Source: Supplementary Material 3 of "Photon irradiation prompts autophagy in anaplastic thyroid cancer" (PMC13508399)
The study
The authors measure autophagy-related transcripts and proteins in anaplastic thyroid cancer tissue and in cultured cells given 4 or 6 Gy of photon irradiation, and follow autophagy live in spheroids.

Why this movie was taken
It belongs to the live monitoring of spheroids made from C643 human anaplastic thyroid cancer cells stably carrying RFP-GFP-LC3B. 5,000 cells were seeded per round-bottom low-attachment well and grown for 4 days. The text describes a single 6 Gy dose, with imaging starting immediately afterwards; the frames do not print the treatment, so an unirradiated control cannot be excluded. LC3B marks autophagosomes. GFP (green) is lost in acidic lysosomes, whereas RFP (red) is acid-stable; overlap looks yellow. Single panel, IncuCyte live-cell imager, probably 10×. Printed clock 0 to 28 days, about 12 h per frame (estimated from the frame count). Scale bar 400 µm; field 1.41 × 0.98 mm.

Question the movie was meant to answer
Do the green and red LC3B signals and the shape of the spheroid change over the 28 days, and if so, when and how?

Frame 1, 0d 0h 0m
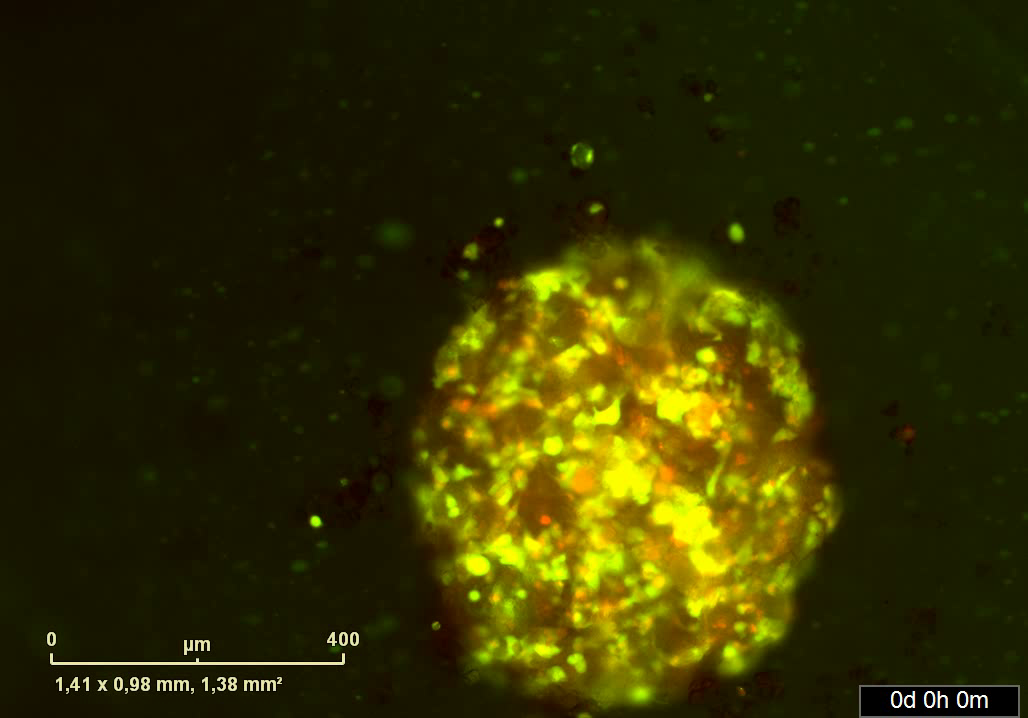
C643 cells that could not attach to the plastic have packed over four days into a compact, roughly spherical tumour model held together by cell-cell contacts, about 0.6 mm across. In other spheroids of this size, oxygen and nutrients reach the rim more easily than the core, so autophagy may already differ with depth.

Every cell carries LC3B, which is soluble in the cytosol until autophagy attaches it to lipid on the growing autophagosome membrane. While the tandem tag sits at near-neutral pH, GFP and RFP shine together. Once the autophagosome fuses with a lysosome, acid quenches GFP and RFP persists. The experiment asks whether this balance, and the spheroid itself, changes over weeks, probably after 6 Gy.

At the start most bright cells carry both signals, so much of their LC3B is not in acid compartments. Single autophagosomes are not resolved, so this could be cytosolic LC3B as much as unfused vesicles. Scattered RFP-dominant cells suggest more acidified LC3B, though unequal expression or dying cells could look similar. Dim patches probably hold low expressers or deeper cells. The rim is intact, with a few loose cells and debris outside. As imaging began right after the dose, this is effectively a baseline.

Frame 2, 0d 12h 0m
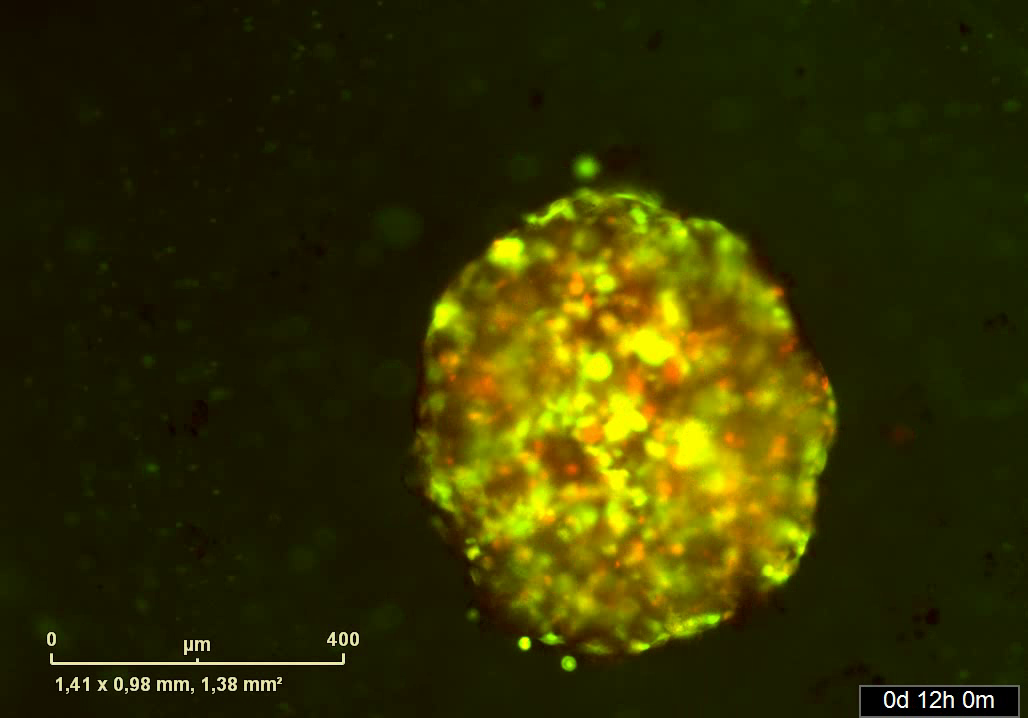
The spheroid stays intact through the first 12 hours and keeps essentially the same diameter, about 0.6 mm, so neither net growth nor collapse has begun. Its cells also largely keep their neighbours: the bright clusters and the RFP-dominant cell in its dim pocket are still recognisable, which argues against wholesale mixing. The whole body has, however, turned by roughly 15°, because these landmarks swing round the centre together. Cell-cell contacts evidently hold firm while the unattached spheroid rolls or turns, probably passively.

The margin is now smoother, with thin, flattened cells lying along it. Cells probably tighten their contacts under cortical tension, but focus has moved from the near surface toward the equator, which alone would sharpen the rim and blur the interior.

The LC3B balance has hardly moved. The ratio of RFP to GFP stays near 1.15 at the centre and near 1.0 at the rim, so the sharper look of some RFP-dominant interior cells is not yet a shift toward acid compartments. The slightly GFP-richer rim fits less acidified LC3B where nutrients arrive first, but it was there from the start. If 6 Gy was given, neither gross cell loss nor a reporter response is visible yet.

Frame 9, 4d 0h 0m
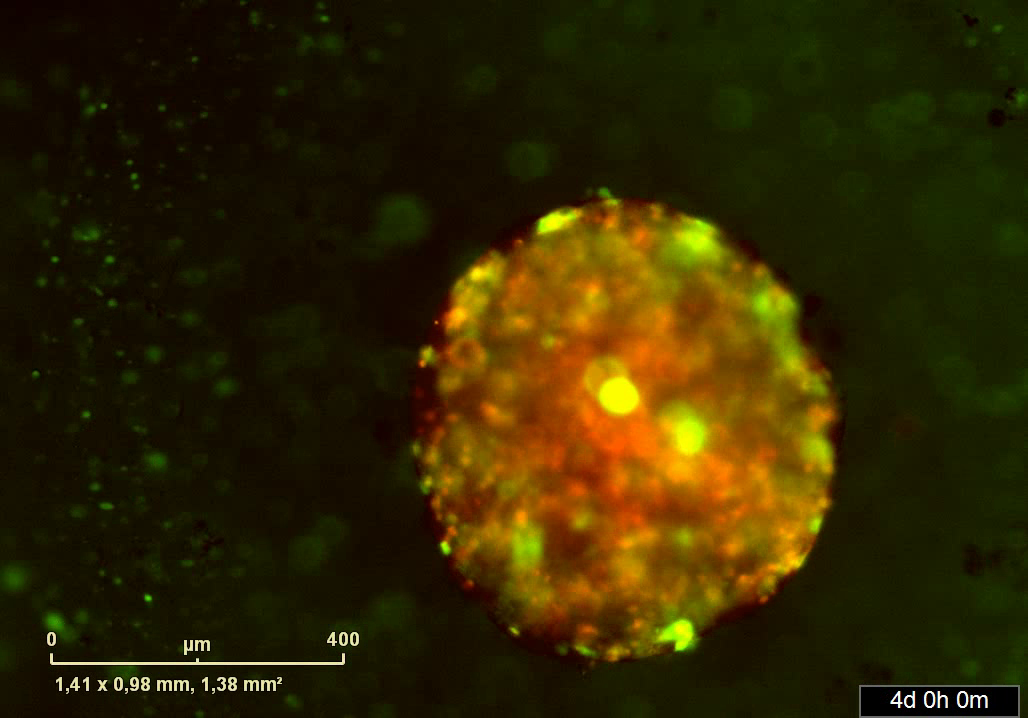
The spheroid's LC3B balance shifts toward RFP dominance over these three and a half days, because GFP is lost while RFP barely changes. Around the core GFP falls by about half, whereas RFP stays within roughly 10%. The ratio of RFP to GFP at the centre climbs steadily, from 1.2 on day 1 to 1.5 on day 2 and 1.8 on day 4. The rim follows later and less far, from 1.0 to 1.4, although scattered cells there keep strong GFP.

Losing GFP against a steady RFP is what delivery of this reporter to lysosomes should produce, since RFP resists lysosomal breakdown (PMC9385206). Probably more LC3B has reached acid compartments, most strongly in the nutrient-poor interior, with or without a radiation effect. Slower synthesis of new reporter would look similar, because old GFP would be lost while old RFP lasted. Dying cells, an acidic core or poorer escape of GFP light from depth could also contribute.

A few rounded bodies near the centre stay bright in both signals as their neighbours lose GFP, which argues against uniform bleaching, though they are so bright that a partial loss could be hidden. The largest, about 55 µm across, may be a giant cell, a cluster or a cell out of focus.

The diameter stays near 0.6 mm and the margin intact, so the reporter changes before the spheroid's size does.

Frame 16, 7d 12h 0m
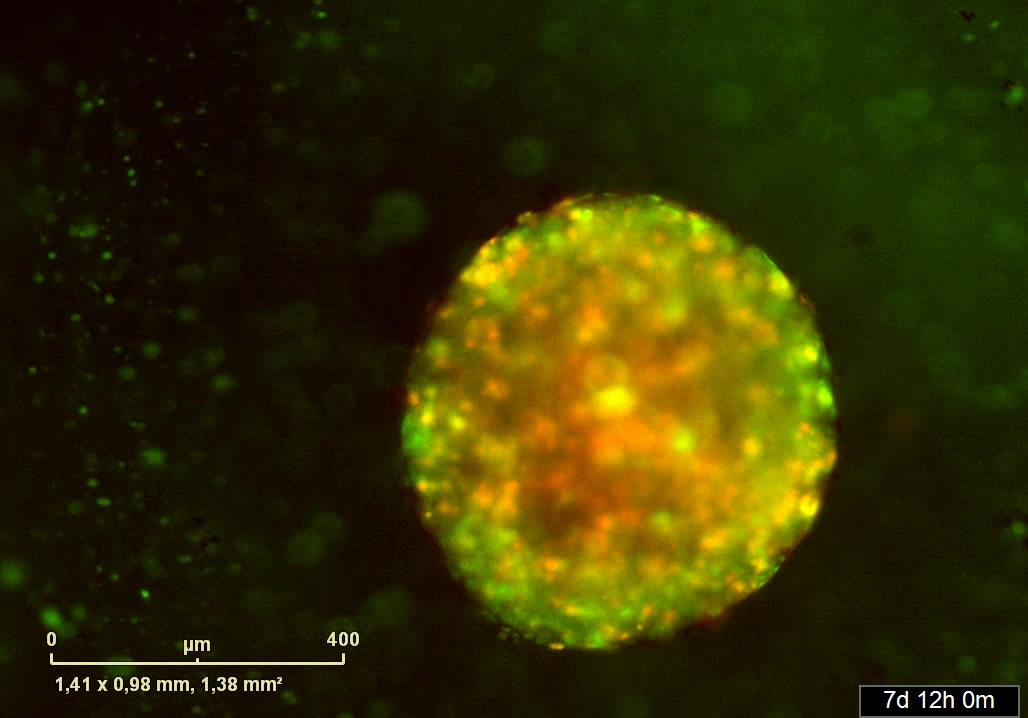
The spheroid reaches its most RFP-dominant state at day 4.5 and then turns back. At that low point the ratio of RFP to GFP is about 2 at the centre, higher still just around it, and near 1.7 even at the rim, so outer cells had also lost GFP. From day 5 GFP begins to return at all depths while RFP stays steady. The rim recovers faster, reaching its starting balance by day 7 and passing it by day 7.5, when many small cells carrying GFP or both signals form a nearly continuous shell. The centre falls only to about 1.55 and stays RFP-rich. The shift was therefore neither permanent nor simple GFP bleaching.

Rim cells now hold more LC3B outside acidic compartments. Better-nourished outer cells probably make fresh reporter or send less of it to lysosomes, and surviving cells may be repopulating the rim. Blocked fusion or weaker lysosomal acidification would look the same, so this does not prove that autophagy has fallen.

The two bright central bodies shrink and dim in place, from about 50 to 40 µm or less, most clearly between days 5.5 and 6, perhaps by death, reporter loss or drift out of focus. The spheroid becomes slightly rounder but stays near 0.6 mm, so any cell gain and loss roughly balance.

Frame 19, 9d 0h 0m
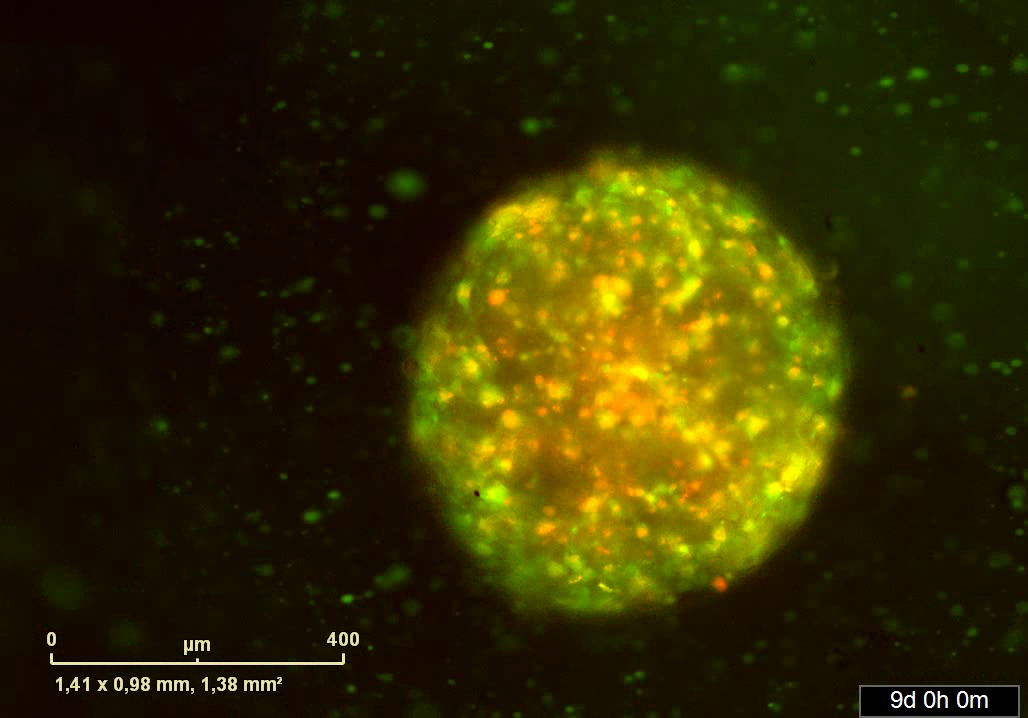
The spheroid's GFP return now reaches the core, which loses most of its strong RFP dominance within a day and a half. On day 7.5 about three quarters of the central area still carries RFP at more than 1.5 times GFP; by day 8.5, at a similar depth, only a quarter does. GFP-rich cells still line the rim. Less of the interior's visible LC3B therefore seems to sit in acid, though brighter outer cells lying over the core would have the same effect. A milder central excess of RFP remains.

By day 9 the focus lies nearer the surface, so the sudden sharpness of many small cells is not a burst of new ones. This view refines the earlier picture of a GFP-rich shell: the outer layer is a mosaic in which compact RFP-dominant bodies sit directly beside cells carrying GFP or both signals. Depth alone cannot explain that. Neighbours probably differ in autophagic state or reporter level, and some of the rounded RFP bodies may be dying cells or engulfed remnants.

The diameter stays near 0.6 mm and no breach or outgrowth appears, so there is still no net growth.

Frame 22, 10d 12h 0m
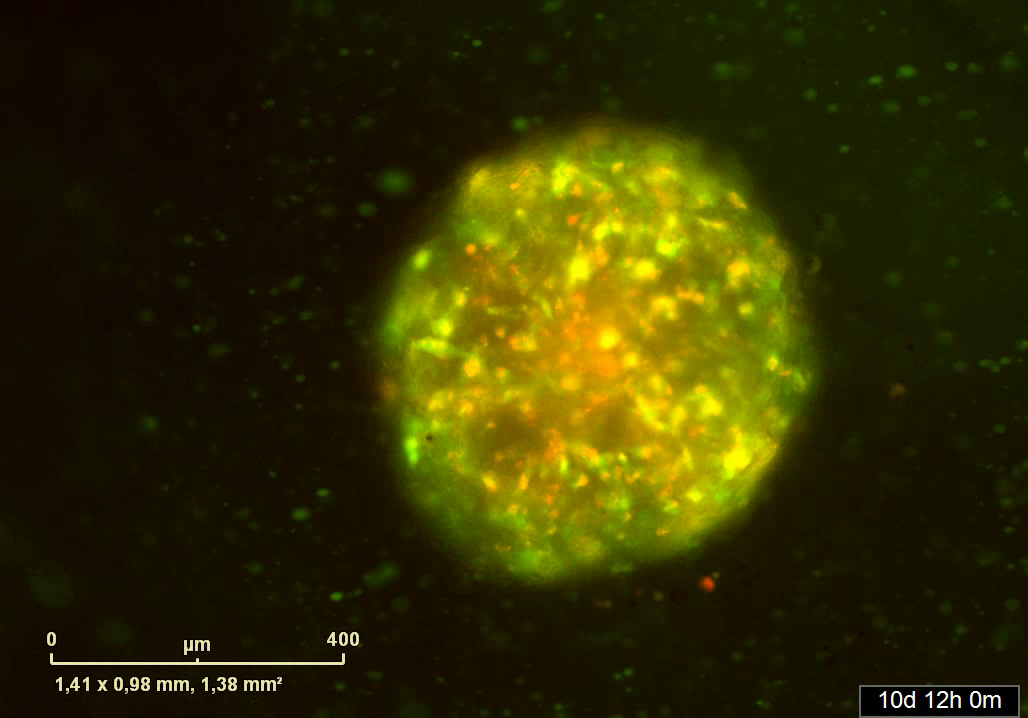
The spheroid's outer layer remains a mosaic, with compact RFP-dominant bodies scattered among cells carrying GFP or both signals. The view at day 10 cuts deeper, so the fair comparison is day 9.5 with day 10.5, both nearer the surface. The RFP bodies are about as numerous in both, so there is no clear sign that they are being cleared. Several peripheral GFP-carrying cells look spindle-shaped at day 10.5, so some surviving cells are probably spreading along the surface. The centre keeps a mild RFP excess that hardly changes over the day, while the rim stays GFP-rich, so the balance between them has nearly paused.

The whole spheroid shifts roughly 45 µm relative to debris on the plastic between days 9.5 and 10.5, mostly in the second half-day, keeping its main internal pattern. It is therefore displaced as one cohesive body, probably passively. An RFP body that seemed to touch its rim stays behind with the debris, so it was probably lying beside the spheroid rather than being newly shed. Diameter remains near 0.6 mm.

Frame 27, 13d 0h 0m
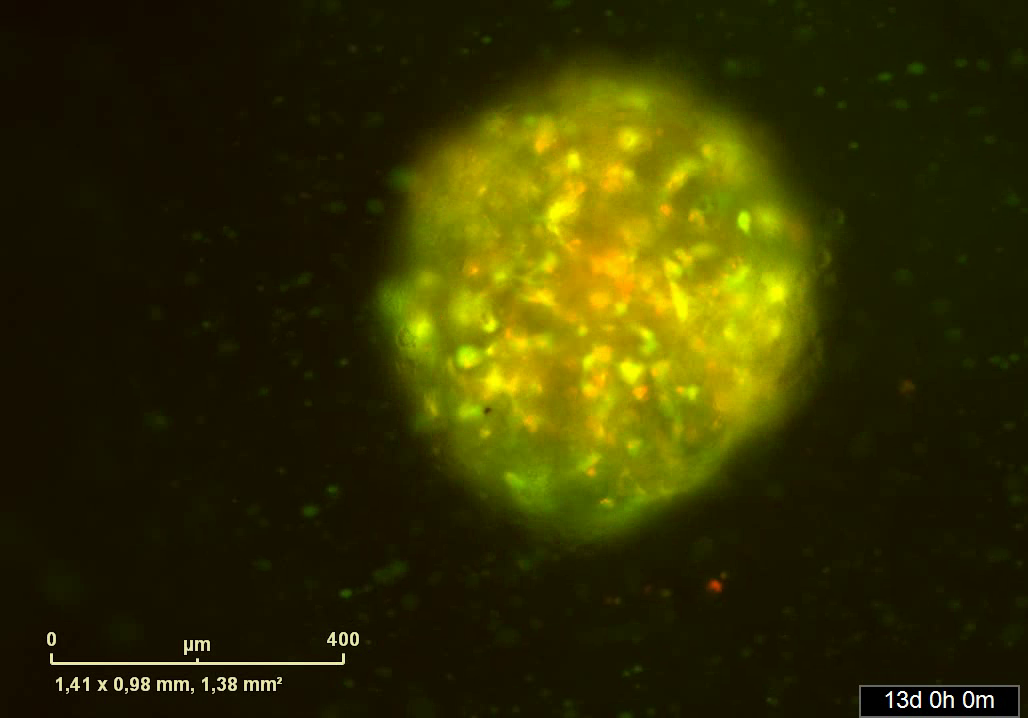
The spheroid keeps its layered LC3B pattern: a small, weakening RFP-rich core persists under outer cells carrying GFP or both signals, so GFP recovery has not spread evenly inward. The ratio of RFP to GFP at the centre eases from about 1.3 to 1.2, while the rim holds below 0.9. From day 11 to 12 one sector of the rim holds a cluster of GFP-rich cells and bulges slightly. Those cells may be survivors multiplying locally, or just high expressers with little LC3B in acid. Near-surface detail at day 12 still shows small RFP-dominant bodies around the periphery.

Between days 12 and 13 the spheroid shifts by nearly 70 µm relative to the debris, mostly in the first half-day. It also turns by roughly 20°, carrying recognisable cell groups and a surface speck with it. Cell-cell contacts therefore still hold it together, and the move was probably passive. The fewer, larger-looking cells at day 13 could reflect this turn and the blurrier view. Its width stays near 0.6 mm, so there is no clear regrowth.

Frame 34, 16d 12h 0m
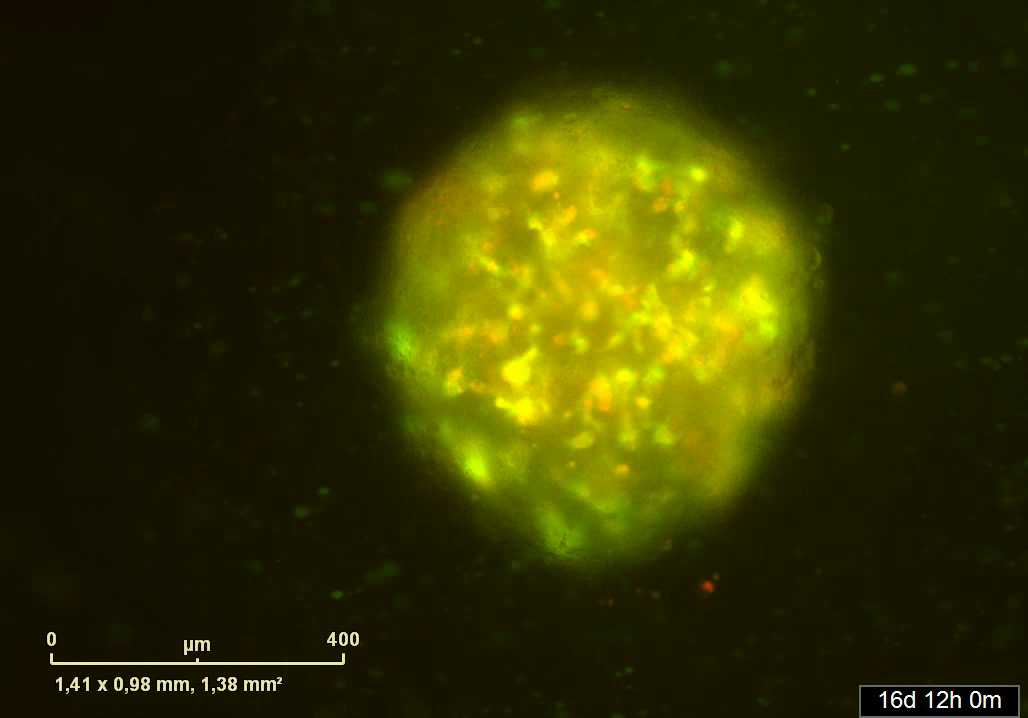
The spheroid's core now loses the last of its RFP excess, completing a decline that had run gradually since day 5. The ratio of RFP to GFP at the centre eases from about 1.2 at days 13 to 14 to 1.07 at day 16.5, dropping below its day 0 value of 1.15 around day 15. The patch that is still visibly RFP-rich shrinks from about a quarter of the central area to almost none. This holds at matched depths, day 14 against 16 and day 13 against 16.5. Less core LC3B probably sits in acid, through new reporter, slower delivery or impaired acidification; brighter overlying cells could add to it. Scattered RFP-dominant bodies persist, which argues against a uniform change in channel balance.

GFP-rich cells remain grouped along one side of the rim, and bright dual-signal clusters hold their places for two days or more, so neighbours stay joined with little mixing. These could be local survivors or simply high expressers. The width stays near 0.6 mm, so the reporter again changes without clear regrowth or collapse.

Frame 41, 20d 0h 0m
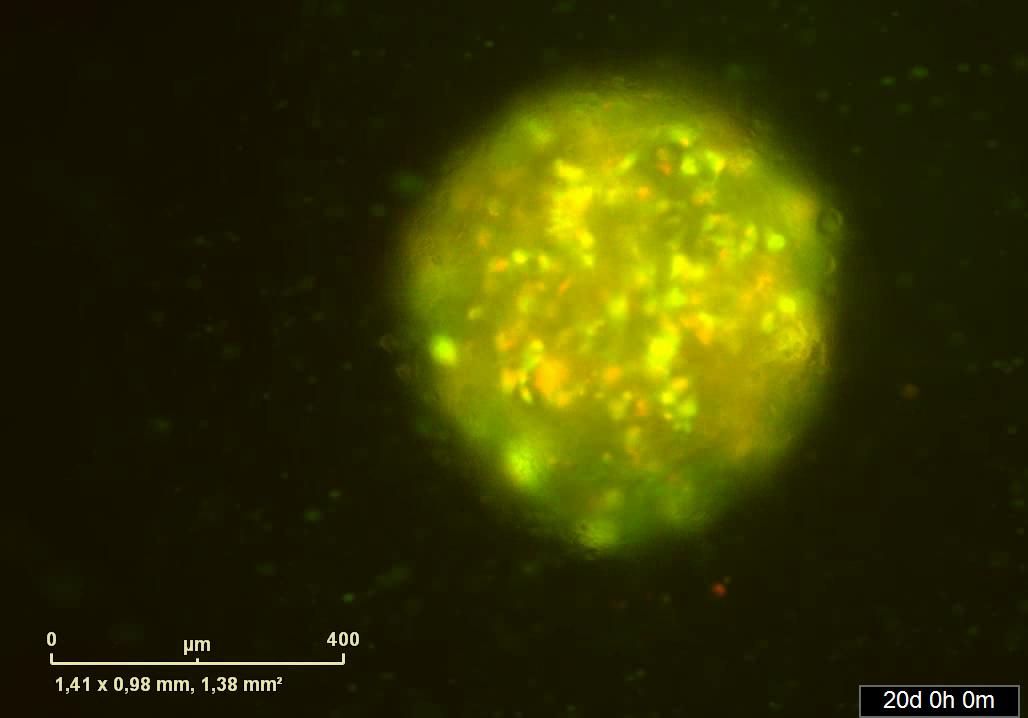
The spheroid settles into a mixed LC3B state, and the RFP-rich core does not return. Views through the interior at days 17.5 and 19.5, at similar depth, both show a broadly dual-signal centre inside a rim mosaic of GFP-rich and RFP-dominant cells. This supports a lasting loss of core RFP dominance, although the cause (new reporter, less delivery to lysosomes or weaker acidification) remains open.

Cell groups now diverge locally. One interior cluster that carries strong dual signal through day 18 becomes more RFP-rich by days 19.5 to 20, while a nearby cluster keeps strong GFP. The first probably moves more LC3B into acid or contains dying cells, so autophagic state seems to vary by neighbourhood rather than simply with depth.

GFP-rich cells persist along the same side of the rim, and the spheroid stays cohesive at about 0.6 mm wide, without clear regrowth, invasion or breakup.

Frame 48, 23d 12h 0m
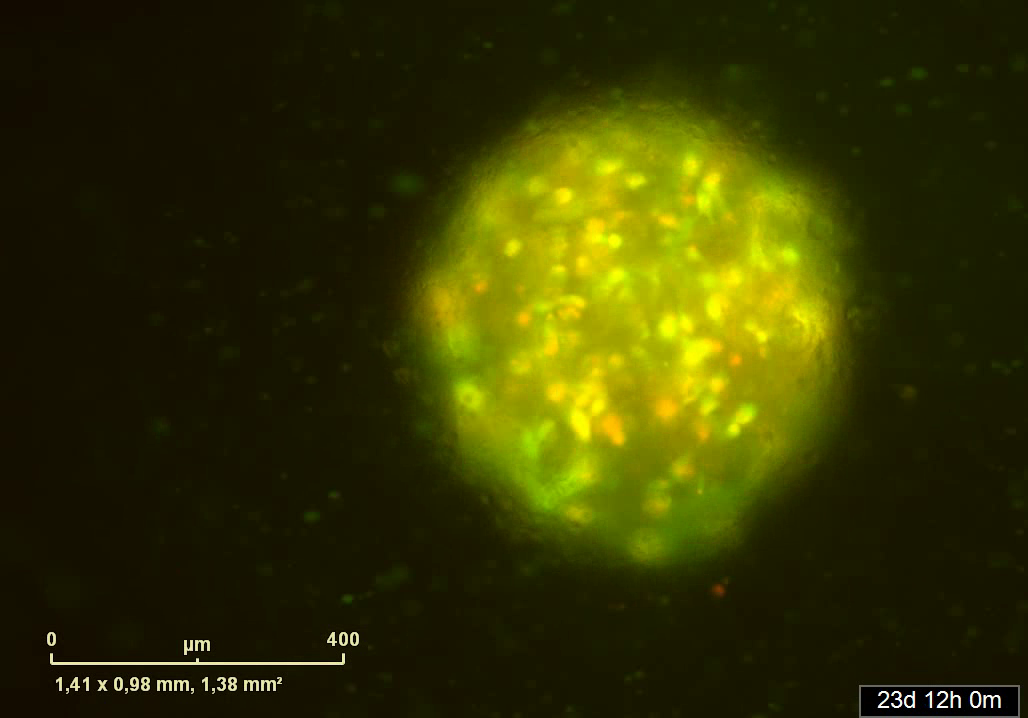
The spheroid stays in its mixed LC3B state, but its near-surface cells now rearrange within groups. A dual-signal cluster above the centre sends out tapered extensions by day 22, contracts to a compact spot by day 22.5 and is reduced to small separate bodies by day 23.5. Its cells probably spread and then retracted, divided or died. A small depth difference could add to this, but it weakens my view that bright clusters simply hold their places.

The RFP-rich cluster persists beside dual-signal cells, so neighbours keep different LC3B states for days. Its stable RFP could mean continuing delivery to lysosomes or slowly degraded reporter in dying cells. Several isolated, rounded RFP-dominant bodies remain near GFP-rich cells.

Deeper views at days 20.5 and 23 both show a dual-signal centre, so core RFP dominance has not returned. GFP-rich cells persist along the same rim sector, and the spheroid remains cohesive at about 0.6 mm, without clear regrowth.

